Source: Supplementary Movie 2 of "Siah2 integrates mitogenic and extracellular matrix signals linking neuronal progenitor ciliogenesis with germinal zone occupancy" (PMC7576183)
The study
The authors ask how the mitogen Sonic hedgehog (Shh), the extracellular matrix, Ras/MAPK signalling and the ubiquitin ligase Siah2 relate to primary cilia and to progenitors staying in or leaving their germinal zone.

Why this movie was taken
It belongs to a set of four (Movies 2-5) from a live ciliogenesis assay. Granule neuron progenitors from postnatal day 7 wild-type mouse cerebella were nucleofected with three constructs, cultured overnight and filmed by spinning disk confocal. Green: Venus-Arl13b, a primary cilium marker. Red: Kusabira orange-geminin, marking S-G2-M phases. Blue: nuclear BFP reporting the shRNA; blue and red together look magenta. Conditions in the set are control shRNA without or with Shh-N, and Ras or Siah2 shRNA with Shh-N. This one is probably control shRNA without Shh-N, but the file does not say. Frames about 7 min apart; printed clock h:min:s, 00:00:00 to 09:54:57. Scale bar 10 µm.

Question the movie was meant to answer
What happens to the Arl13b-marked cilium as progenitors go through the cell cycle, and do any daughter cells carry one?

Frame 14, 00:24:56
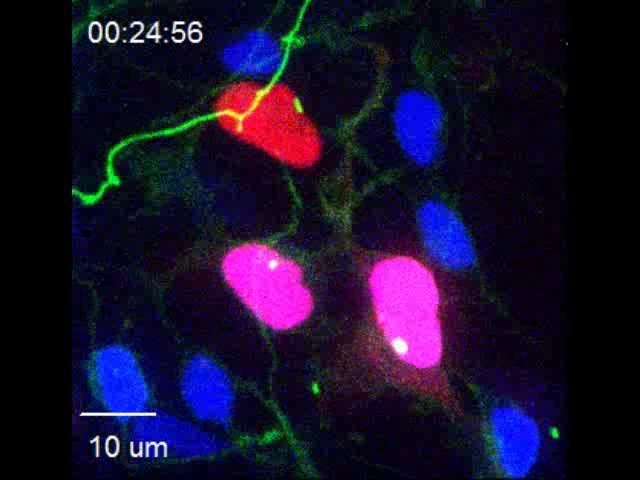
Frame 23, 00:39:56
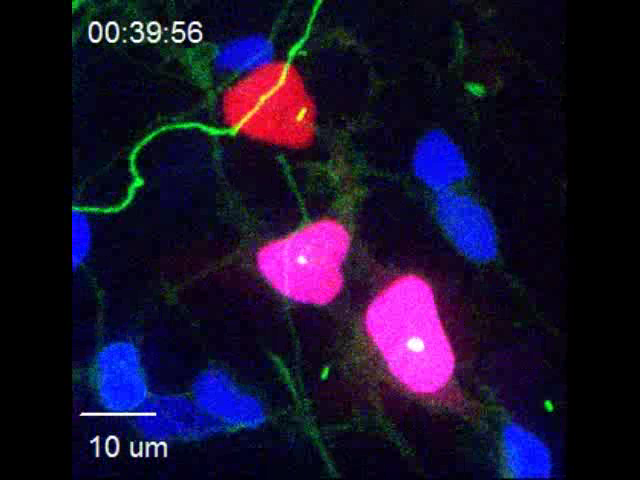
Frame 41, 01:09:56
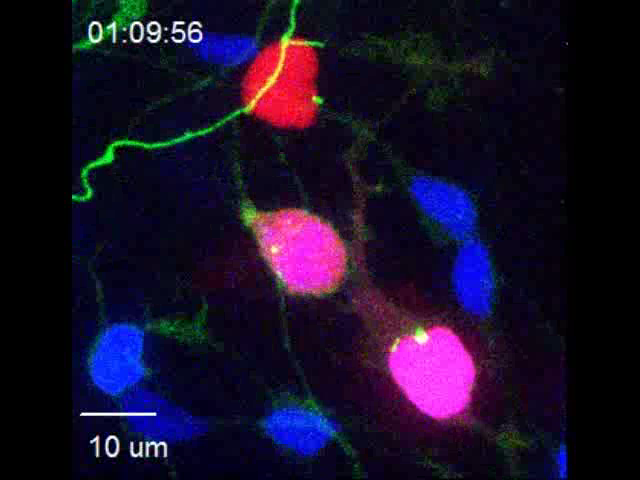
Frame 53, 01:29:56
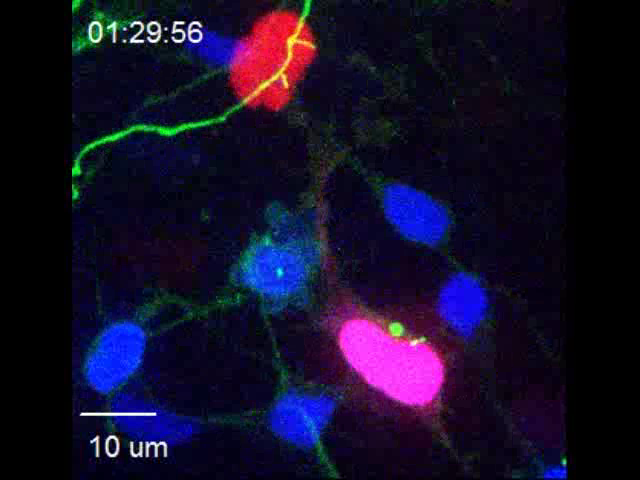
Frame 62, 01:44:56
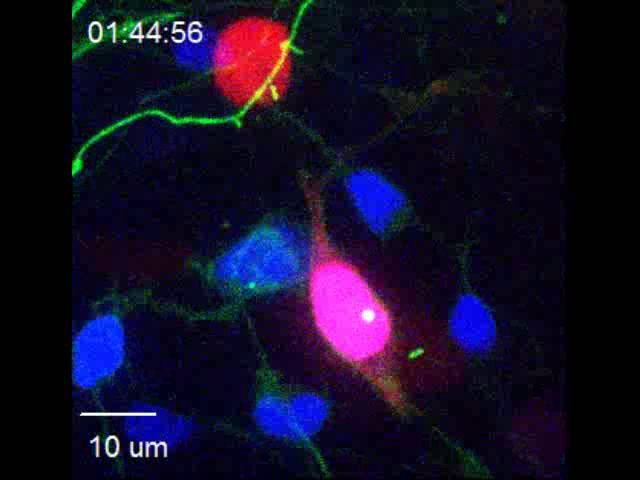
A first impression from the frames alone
An Arl13b rod moves about 10 µm independently of the labelled nuclei, meets the round Arl13b body, separates and then vanishes near envelope breakdown. Seen: from about 00:20 to 00:50 the rod lies in apparently empty space between two S/G2 cells. By 01:09:56 it is roughly 9-10 µm closer to the central nucleus. At 01:24:56 it touches the round body like a stick on a ball. By 01:44:56 it lies alone outside the cell at similar length, and it is gone by 01:54:56. Two rod-like objects were present at 00:00:00, one near each progenitor, so the sampled frames do not show which one this is. Known: a cilium is anchored on a centriole and normally moves with its cell's centrosome. Inference: it could be a long centrosome excursion, a cilium of an unlabelled passing cell, or a shed cilium fragment that touches a neighbour. Because the rod disappears without clear shortening, shedding or loss of focus competes with gradual resorption. The notes changed its owner several times and did not consider that it may have come from the first progenitor.

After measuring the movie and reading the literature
A wandering cilium passes a dividing progenitor
In one film, one small cilium-like rod of roughly constant length moves about 10 µm away from a brain progenitor, returns across it and fades as that cell enters division; which cell it belongs to cannot be told from this film.

What cannot be settled comes first: the film has no centriole or membrane label and no z information, so the rod's owner and the cause of its loss are untested. This is one rod, beside one progenitor, in one movie.

The rod itself is real. The video repeats each image about three times, so one frame per time point was used. It was measured in 21 of 22 time points to 01:49:56; in the other it merges with the round body.

Tracking corrects the first reader on origin. The rod does not begin in the gap between cells: it starts over the cytoplasm of the central progenitor, about 5 µm from that cell's round Arl13b body, moves out 9.4 µm, stays beyond the visible lamella, and returns. The reported approach of about 10 µm between 00:49:56 and 01:09:56 is correct. It crosses the nucleus in projection, touches the round body at 01:24:56 and exits on the other side. Length stays near 2.5 µm. At 01:49:56 an object taken to be the rod is about half as bright, and at 01:54:56 none is found; the cell has by then rounded.

Whose is it? Not the first progenitor's: that cell's spot is at least 12.3 µm away throughout. The rod's steps do not follow the central nucleus, whereas the round body does (r=0.58). The central cell thus already has an Arl13b structure of its own. My leading guess, at 0.45, is a neighbour's cilium whose cell body is not visible. One of three sister movies supports the possibility: in Movie 4 a rod far from every labelled nucleus moves through apparently empty space. Movie 3's similar rod stays beside a dim nucleus, so it has a possible owner. None of the three showed the full sequence in the frames sampled.

Several results count against this guess. No nucleus was found travelling with the rod. The track begins in the central cell and ends as it rounds. Its steps weakly follow the central round body (r=0.29, p=0.04). A red patch that looked like a carrier dims with the central cell's geminin and is probably its own blur. Movie 4's rod would fit shedding too. A second structure of the central cell (0.27) and a shed cilium (0.23) remain open.

The source paper shows this field in Fig. 5b as control shRNA without Shh-N and does not mark the rod. The nearest paper opened, an EM study of P7 cerebellum, reports progenitor cilia enveloped by adjacent cells; only the single live track is new. The practical point, for this projected film, is that a rod lying over a cell may not be that cell's cilium. Whether any published score was affected was not tested.

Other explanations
A) A second cilium or centrosome-based structure of the central progenitor, about 0.27. For: starts in its cytoplasm (f1-f6), on its lamella at f33-f36, weak correlation with its round body, loss at rounding. Against: the cell already has an Arl13b body; rod 11-14 µm away and outside the visible lamella about 30-40 min; no correlation with the nucleus.
B) A shed cilium or fragment carried on cell surfaces, about 0.23. For: near-constant length, no visible owner; whole-cilium shedding is known in other mammalian cells (PMC6699714). Against: no shedding event seen; track already under way at frame 1.
C) Cilium of the first progenitor, under 0.03: the rod is at least 12.3 µm from that cell's spot in every measured frame, with no step correlation. It does come within 4.6 µm of that nucleus edge at f33.
D) Noise or compression, under 0.02: seen in 21 measured frames, rotating and moving.
E) A dim geminin-positive nucleus below as carrier (would be a form of the leading guess). A red patch surrounds the rod at f60-f67, but between f76 and f78 it falls 40 to 13.5 together with the central cell's side halo (16 to 9) and nucleus (247 to 193). Probably the central cell's own blurred signal; not counted as an owner.

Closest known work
Nearest opened: PMC11320830 (passages). P7 cerebellar EM: most S/G2 progenitors still have cilia, none at mitotic centrioles, and over 25% of pocket cilia are enveloped by an adjacent cell after leaving the pocket. Same: progenitor cilia touching neighbours. Different: fixed tissue, no movement.
PMC6699714 (opened, passages): whole-cilium shedding live, length flat until loss. Different: other cells, faster imaging, known owner.
PMC7252506 (opened, passages): chick neural tube, cilium abscised and an Arl13b particle retained. Different: apical abscission of neurons.
PMC3541541 (abstract opening only): long-lasting cilia-cilia contacts. PMC4289176 (abstract opening only): centrosome motility before nucleokinesis in granule neurons, relevant to rival A.
Left as new: only one live track of an Arl13b rod passing over a granule progenitor, owner unknown.

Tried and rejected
First progenitor as source: rejected by tracking. Dim red carrier nucleus: rejected because the patch dims with the central cell at anaphase. Dim blue carrier: none seen. Automatic counts of rods >3 µm from nuclei (main 78/142, Movie 3 188/463, Movie 4 35/112, Movie 5 108/125) include neurites, text and debris and are not used as rates. One counting attempt gave no output. Movie 4 tracker positions from f33 may be another object and are not used. Withdrawn from the first draft: counting Movie 3's rod as ownerless, and treating a neighbour's cilium as more likely than not.

